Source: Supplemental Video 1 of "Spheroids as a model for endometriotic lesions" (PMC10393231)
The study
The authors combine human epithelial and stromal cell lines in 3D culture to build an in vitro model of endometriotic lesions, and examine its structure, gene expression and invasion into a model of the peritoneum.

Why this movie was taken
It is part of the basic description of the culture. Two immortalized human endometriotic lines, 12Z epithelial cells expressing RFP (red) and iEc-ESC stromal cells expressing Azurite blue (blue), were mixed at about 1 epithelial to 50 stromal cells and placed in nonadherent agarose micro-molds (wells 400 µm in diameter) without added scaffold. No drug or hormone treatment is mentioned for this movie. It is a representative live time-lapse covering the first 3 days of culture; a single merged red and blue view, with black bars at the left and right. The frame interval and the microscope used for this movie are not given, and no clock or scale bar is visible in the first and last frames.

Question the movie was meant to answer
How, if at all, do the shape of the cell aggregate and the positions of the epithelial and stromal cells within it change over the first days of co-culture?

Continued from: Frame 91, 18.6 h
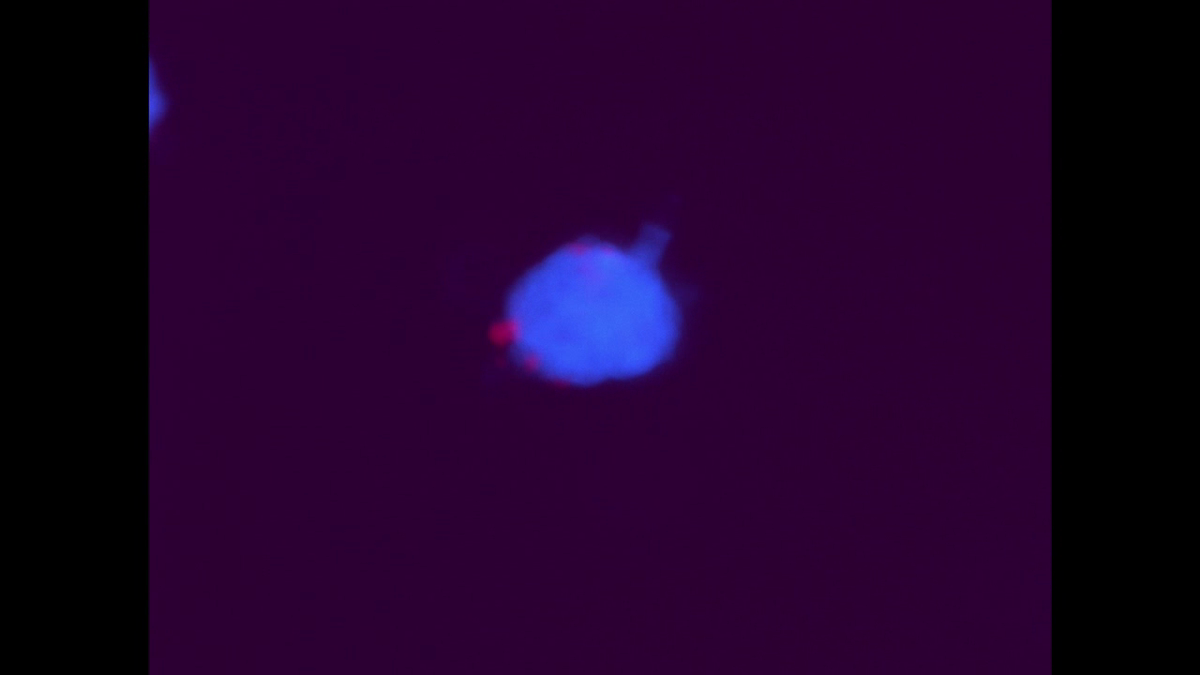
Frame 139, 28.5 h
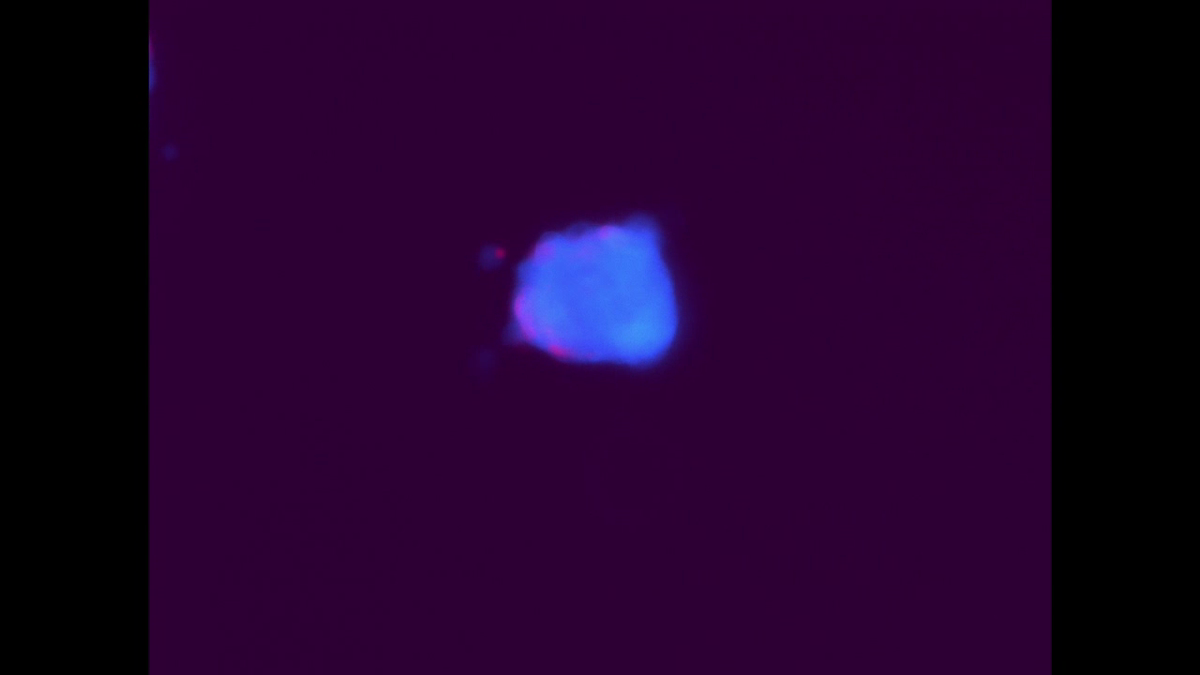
The epithelial cells are spreading onto the stromal surface, changing from a bulging cluster into a thin, discontinuous rim. The RFP-positive cluster still protrudes at 23.5 h, lies flattened against the body as two patches by about 24.8 h, and then extends along the left and lower left margin. The stromal outgrowth meanwhile keeps nearly the same angle, so in-plane rotation cannot explain this; tilt could contribute. Stronger epithelial-stromal adhesion, through cadherins or integrins binding stromal matrix, probably outcompetes the cluster's own cohesion. Peak RFP falls after about 25 h as the patches lengthen, which fits thinning, yet total RFP rises by about half over the interval, so spreading of the same cells is not the whole story: division, more reporter per cell, or cells coming into view or focus could add signal. This is the clearest evidence yet for surface placement, but epithelial coverage remains incomplete.

The stromal cells also draw in the outgrowth, which shortens late and merges into a broad upper right corner, making the body more angular while overall size hardly changes. Tension across its base probably reincorporates these cells. From about 22 h a small Azurite-positive body with an RFP-positive spot beside it lies detached at the upper left, perhaps shed cells or debris, but its release is not seen.

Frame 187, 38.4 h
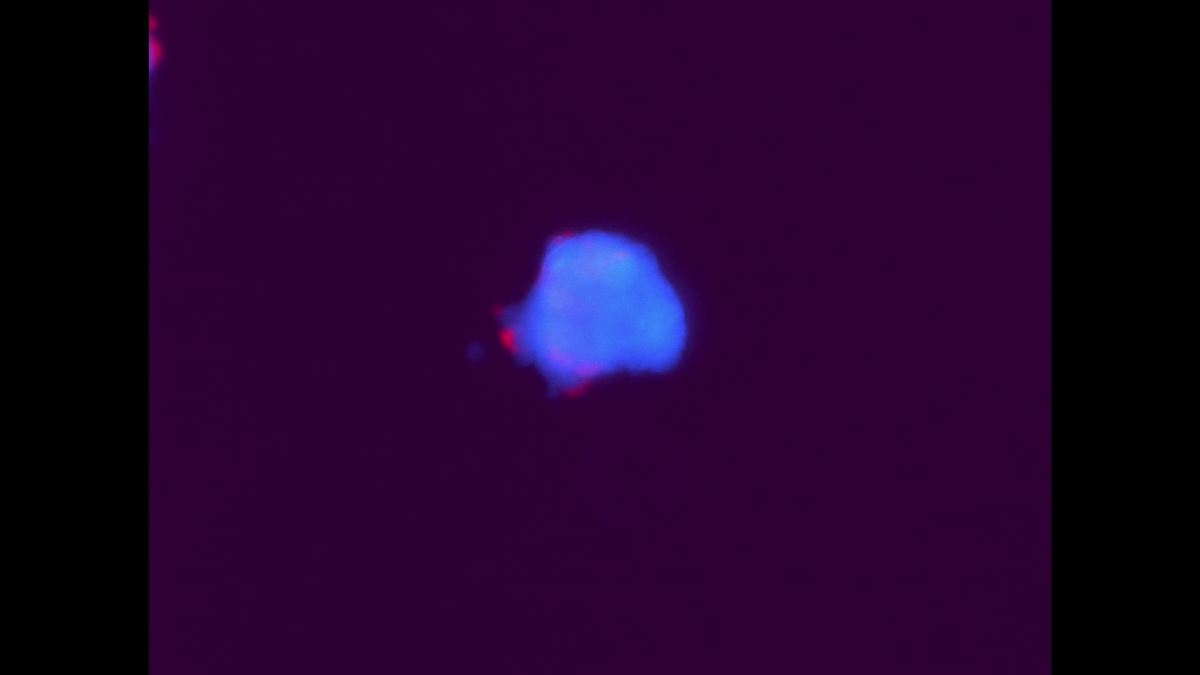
The thin epithelial rim breaks into separate clumps, so spreading has not made a stable sheet. RFP-positive cells line the left and lower left margin until about 33.4 h. From 34.7 h, bright foci project on the left, and by 38.4 h others cap a lower protrusion and the upper left edge. Cohesion among epithelial cells, or local protrusion of the stroma beneath, probably competes with spreading; tilt or cell rounding could contribute. The earlier flattening was therefore at least partly reversible. Over the same hours RFP patches become distinct over the left half of the stroma, so part of the epithelial signal no longer lies in profile. Those cells could be on the near or far surface, brought into view by tilt, or inside. Total RFP rises by roughly half, through division, more reporter, or cells coming into view. RFP foci at the visible edge of the neighbouring aggregate fit a surface preference.

The body rocks back and forth by about 15 degrees or less without net turning after 33.4 h. The detached Azurite-positive body and its RFP-positive spot come to lie against the left margin between 32 and 36 h, and the RFP spot stays on that flank, so these cells probably joined or rejoined the aggregate. A second, separate Azurite-positive body remains clear of the lower left margin. The stromal cells smooth the upper right corner and form a tapered left flank without clear further compaction, so cohesion persists while the surface keeps remodelling.

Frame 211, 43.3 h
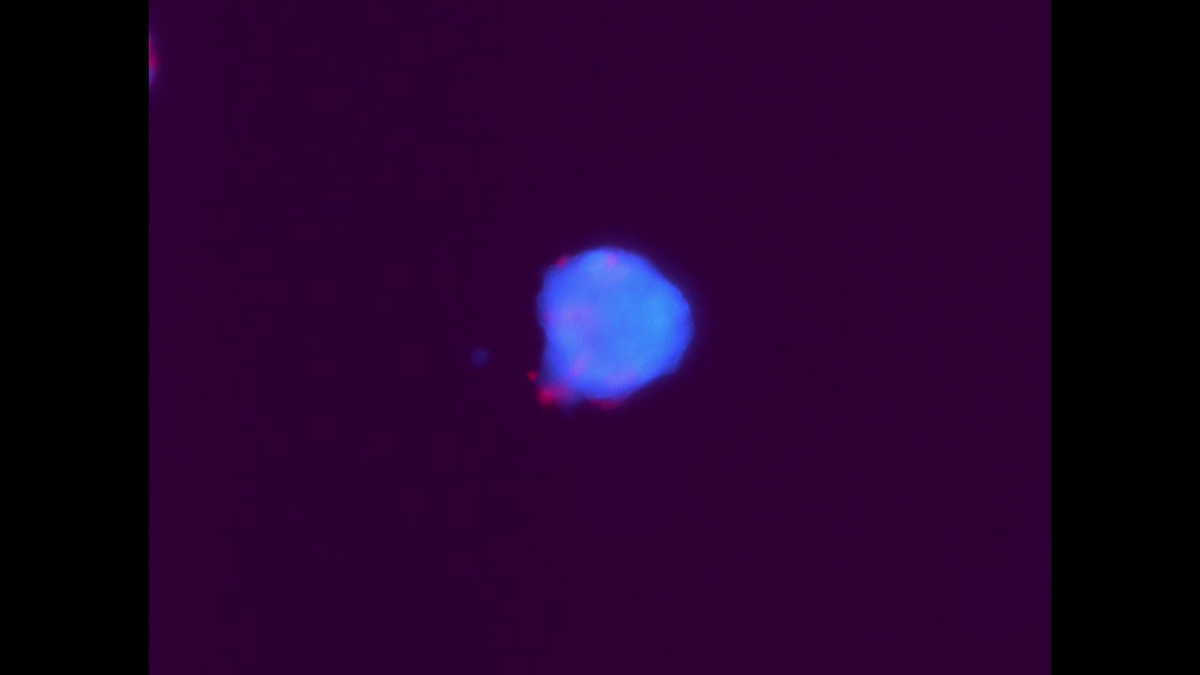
The stromal cells round the aggregate again with only a slight loss of size, so tension is now mainly smoothing the surface. The tapered left flank narrows by 40.0 h, broadens again by 40.8 h and becomes a small lower left corner by 43.3 h, while the lower protrusion flattens into the margin. Cortical actomyosin tension probably draws such projections in, although the back-and-forth outline suggests tilt contributes.

The RFP-positive epithelial foci on that flank swing counterclockwise to the lower left, mostly late, and the lower cap follows by a smaller angle. The body as a whole turns the same way by roughly 25 degrees, so this is mainly rotation plus local deformation or tilt, not epithelial crawling alone. These cells remain at the rim as discrete clumps, so no continuous epithelial layer has formed. Other RFP foci stay distinct over the body throughout, mostly its left half, and they drift with it. They could lie on the near or far surface or inside, so the epithelial cells cannot be called mainly peripheral at this stage.

The Azurite-positive body beside the lower left appears to touch the flank near 42 h, then lies clearly apart at 43.3 h, so that contact was loose or only apparent. The RFP-positive spot on the flank stays with the aggregate.

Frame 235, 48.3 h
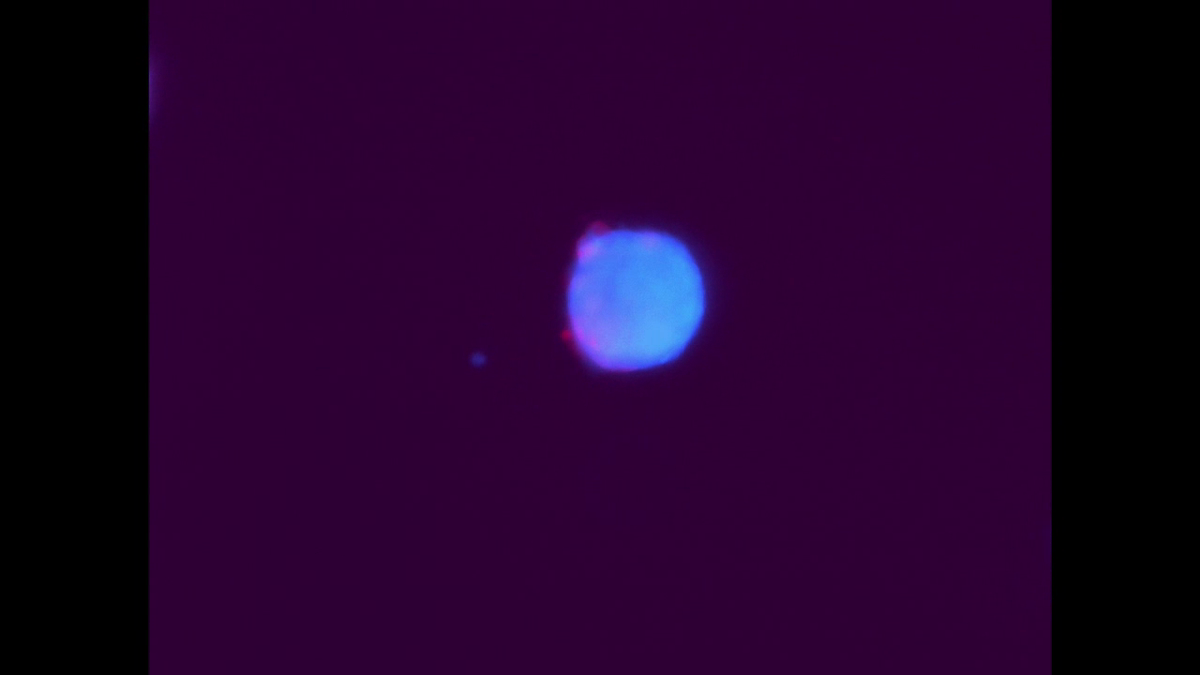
The stromal cells resume compaction, drawing the aggregate into a nearly circular, smooth body about a tenth smaller in both width and height. The lower left corner goes first: it shortens by 45.0 h and is largely merged into the flank by 45.8 h, after which the remaining straight sides round up. Cortical tension probably reels in this weakly packed projection. Tilt could hide part of it, but shrinkage in both dimensions fits real contraction, and brighter Azurite fits denser packing.

As the corner withdraws, its RFP-positive epithelial clump shrinks to a small bud on a broader, fainter signal overlapping the stroma, as if the cells flattened or were partly covered. At the upper left, epithelial cells brighten by 47.4 h and bulge out by 48.3 h, through tilt or local rounding. Much of the RFP still overlies the left half of the stroma instead of standing in profile. That fits cells spread over the near or far surface, but buried cells would look the same, so the rim position is not decisive here and there is no continuous layer.

The aggregate also shifts upward and to the right with only slight net turning, while the small Azurite-positive body stays put, confirming that the two are not joined.

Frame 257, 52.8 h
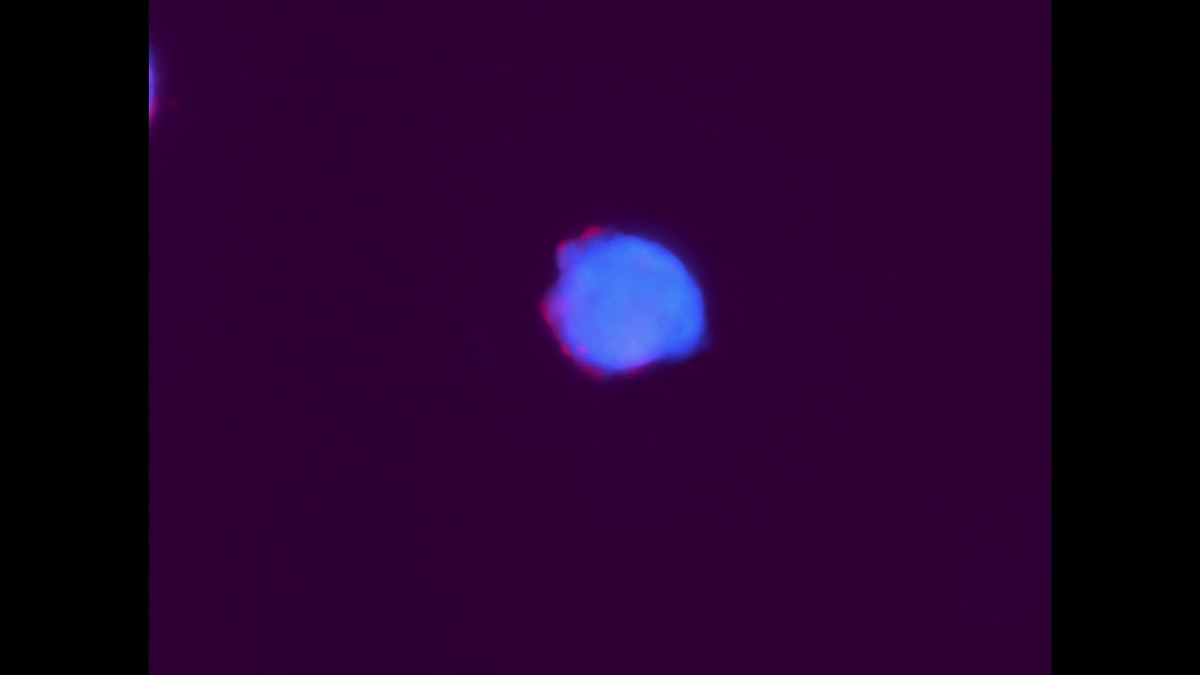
The epithelial cells now form a broken cap along the aggregate's left side, while the stromal body loses its round outline. From 49.7 h, RFP-positive patches become distinct along the left and lower left margin, and by 52.0 h they reach the underside. The upper-left clumps keep nearly the same angle, arguing against much in-plane rotation. The patches could be spreading or rounding cells, but the neighbouring aggregate's edge and RFP foci sharpen too, so a focus change probably reveals cells already there. Either way, epithelial cells occupy the rim in separate patches, leaving the right side largely bare.

The stromal cells extend a tapered lower right corner by 52.0 h, and with a left bulge this widens the body by about an eighth, while its height is unchanged and its projected area grows only about a twentieth. Local protrusion or relaxed surface tension could do this, as could tilt. Azurite also dims, so the compaction and brightening noted at 48.3 h were partly reversible or reflected tilt and focus. The small detached Azurite-positive body breaks up in outline, then nearly disappears, through defocus or perhaps cell death.

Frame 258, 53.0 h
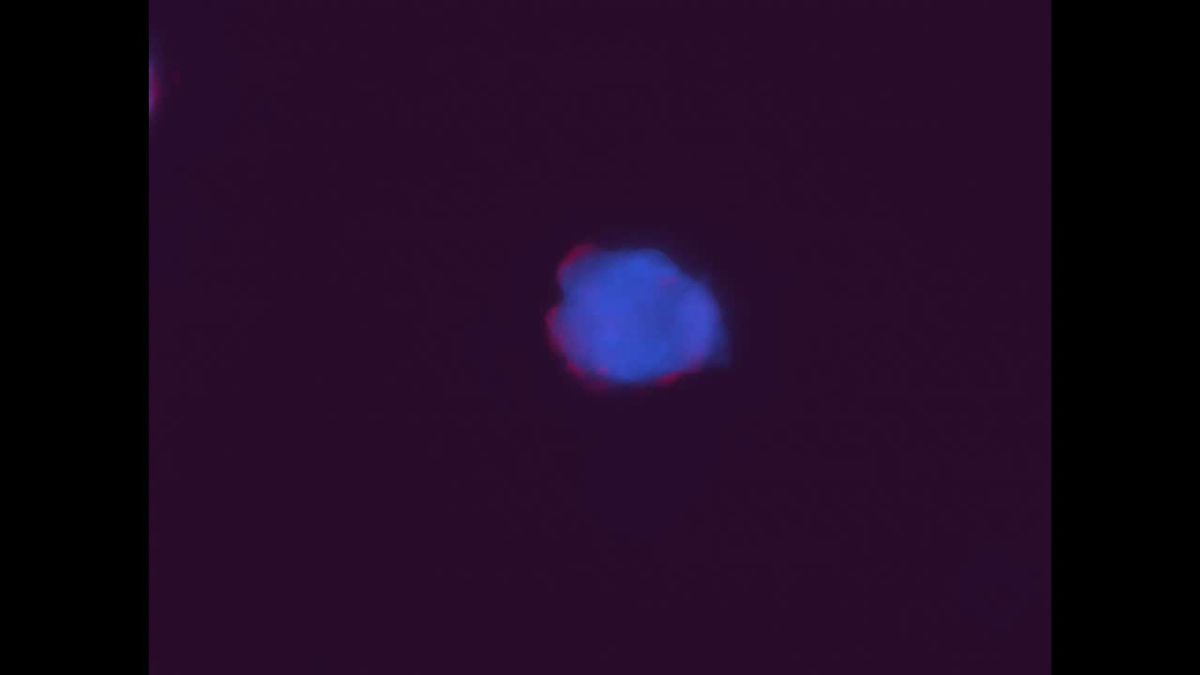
The stromal body has become lumpier and the epithelial cells reach further round it. The background and both reporters dim together in the aggregate and its neighbour, so the loss of brightness is probably a change in exposure or display, not reporter loss or cell death. The image shown at 52.8 h had been held since about 52.0 h, so this step spans roughly an hour by the labels, like those before it. The shape change is then no larger than earlier ones and can be remodelling, although a break in recording cannot be excluded.

The stromal cells now show a stepped upper right side, with a right-hand lobe partly set off by a dimmer band, and the body is slightly wider and flatter. The left epithelial patches keep nearly the same angle while the underside RFP patch lies further right, so tilt or local deformation fits better than simple in-plane rotation. The aggregate also shifts while its neighbour hardly moves, as expected of unanchored tissue.

RFP-positive cells along the lower right, and a faint focus at the upper right, mean the right side is less bare than I judged at 52.8 h. Coverage remains patchy.

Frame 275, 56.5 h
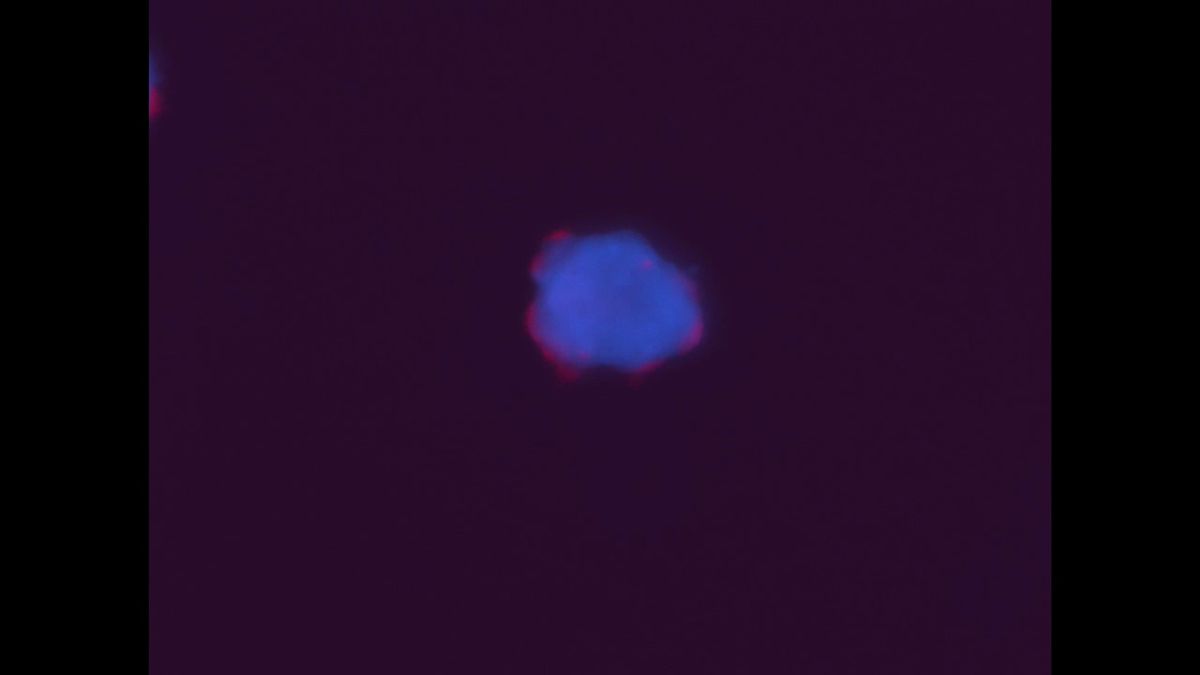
The stromal cells fuse the right-hand lobe back into the aggregate, so local cohesion is smoothing the body without clear overall compaction. The dim band beside the lobe fades by 54.3 h, and the faint lower right tip is gone by 55.9 h, while total size hardly changes. Spreading cell contacts and cortical tension probably absorb these features, though a focus shift could hide the dim tip. A smaller stromal projection persists at the upper right.

The epithelial cells become visible further round the rim: RFP now marks the right and lower right margins, while the lower clumps bulge slightly and the upper-left patch resolves into two foci. The upper-left and left patches, and the focus over the upper right, keep their places relative to the body as it drifts, arguing against substantial turning. Local spreading or rounding, or sharper focus, fits better. Epithelial cells now sit on most sides, though the broken coverage is still no continuous layer, and buried cells may be masked.

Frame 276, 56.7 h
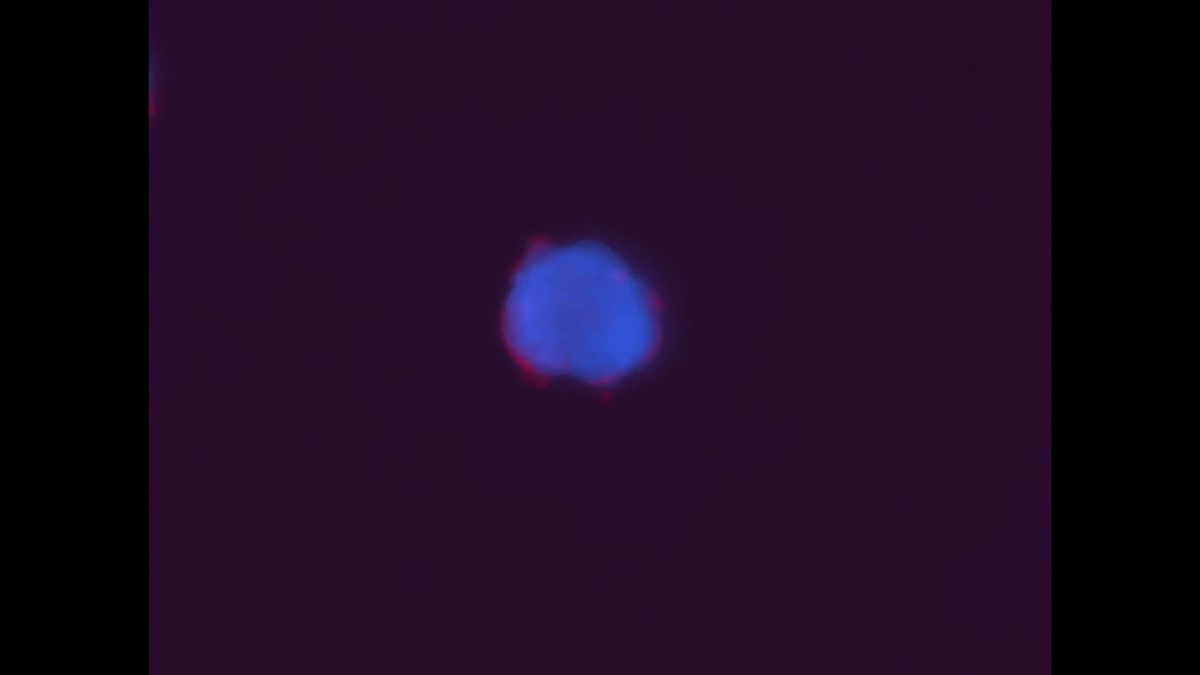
The stromal cells round the aggregate up by pulling in its pointed right side: the body narrows by roughly a tenth while its height grows slightly, so this is mostly reshaping with little further compaction. The upper right projection is gone, and Azurite brightens toward the lower right, where retracting cells would pack more densely. Cortical actomyosin tension probably drives this, though tilt could foreshorten the right side. The image shown at 56.5 h had been held since about 55.5 h, so the change spans roughly an hour by the labels, not 0.2 h. A shallow notch persists in the lower margin, so smoothing is incomplete.

The epithelial patches keep their order around the rim, and the focus over the upper right holds its place, arguing against much in-plane turning. The RFP-positive cells therefore seem to ride the deforming stromal surface. Those at the upper left stand out further, and one small RFP-positive body beneath now looks separated from the margin. It may be a loosely tethered or shed cell, or debris, showing that surface attachment remains weak in places.

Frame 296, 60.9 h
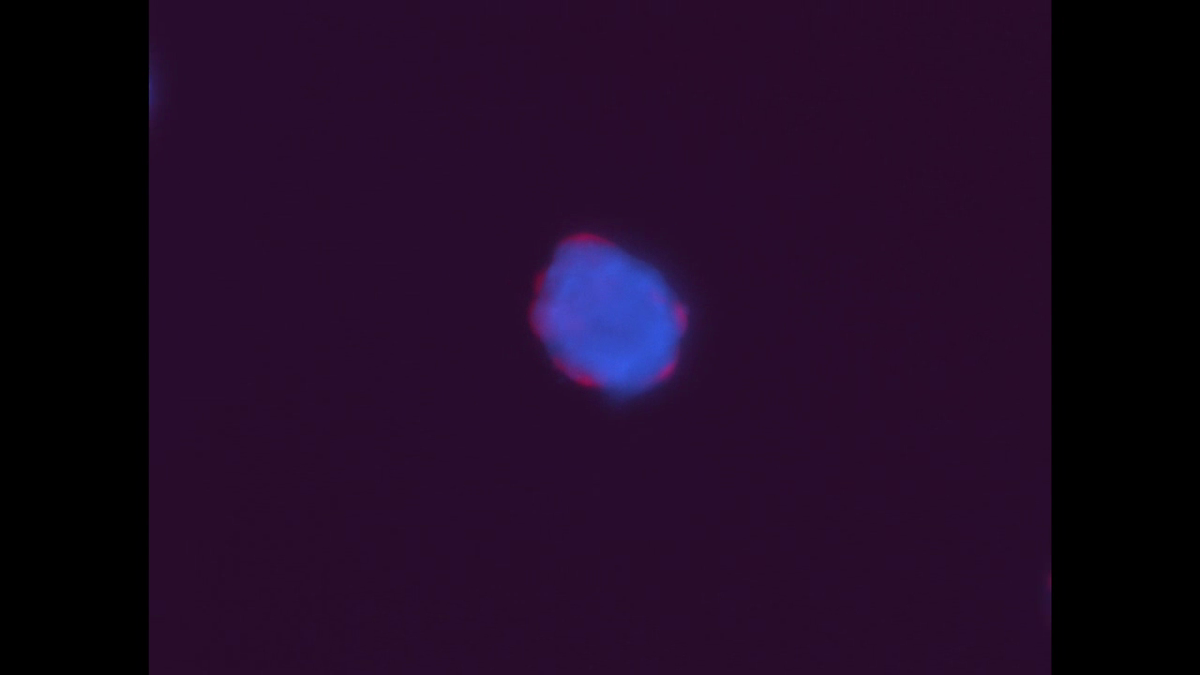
The stromal cells push out a local lobe and then fold it into the main body, so the aggregate remodels into an oval instead of rounding further. The lobe rises at the upper left beneath an RFP-positive clump, is clearest by 59.4 h, then broadens as its cleft smooths away. Height gains about a tenth while width hardly changes. Local protrusion followed by spreading cell contacts probably explains this; tilt could also bring the lobe into profile.

The epithelial cells on the lobe change from a projecting clump to a flatter arc over its crest, as if spreading on stroma. The lower notch fills by 60.2 h as RFP patches on its two sides come together in a nearly continuous strip. The upper cap and the faint upper right focus shift clockwise by roughly 20 degrees, so modest turning or tilt contributes.

The small RFP-positive body below is no longer separate by 58.2 h, so it may have been recaptured or lost from focus. Epithelial patches now mark most sides, but gaps remain, especially along the upper right.

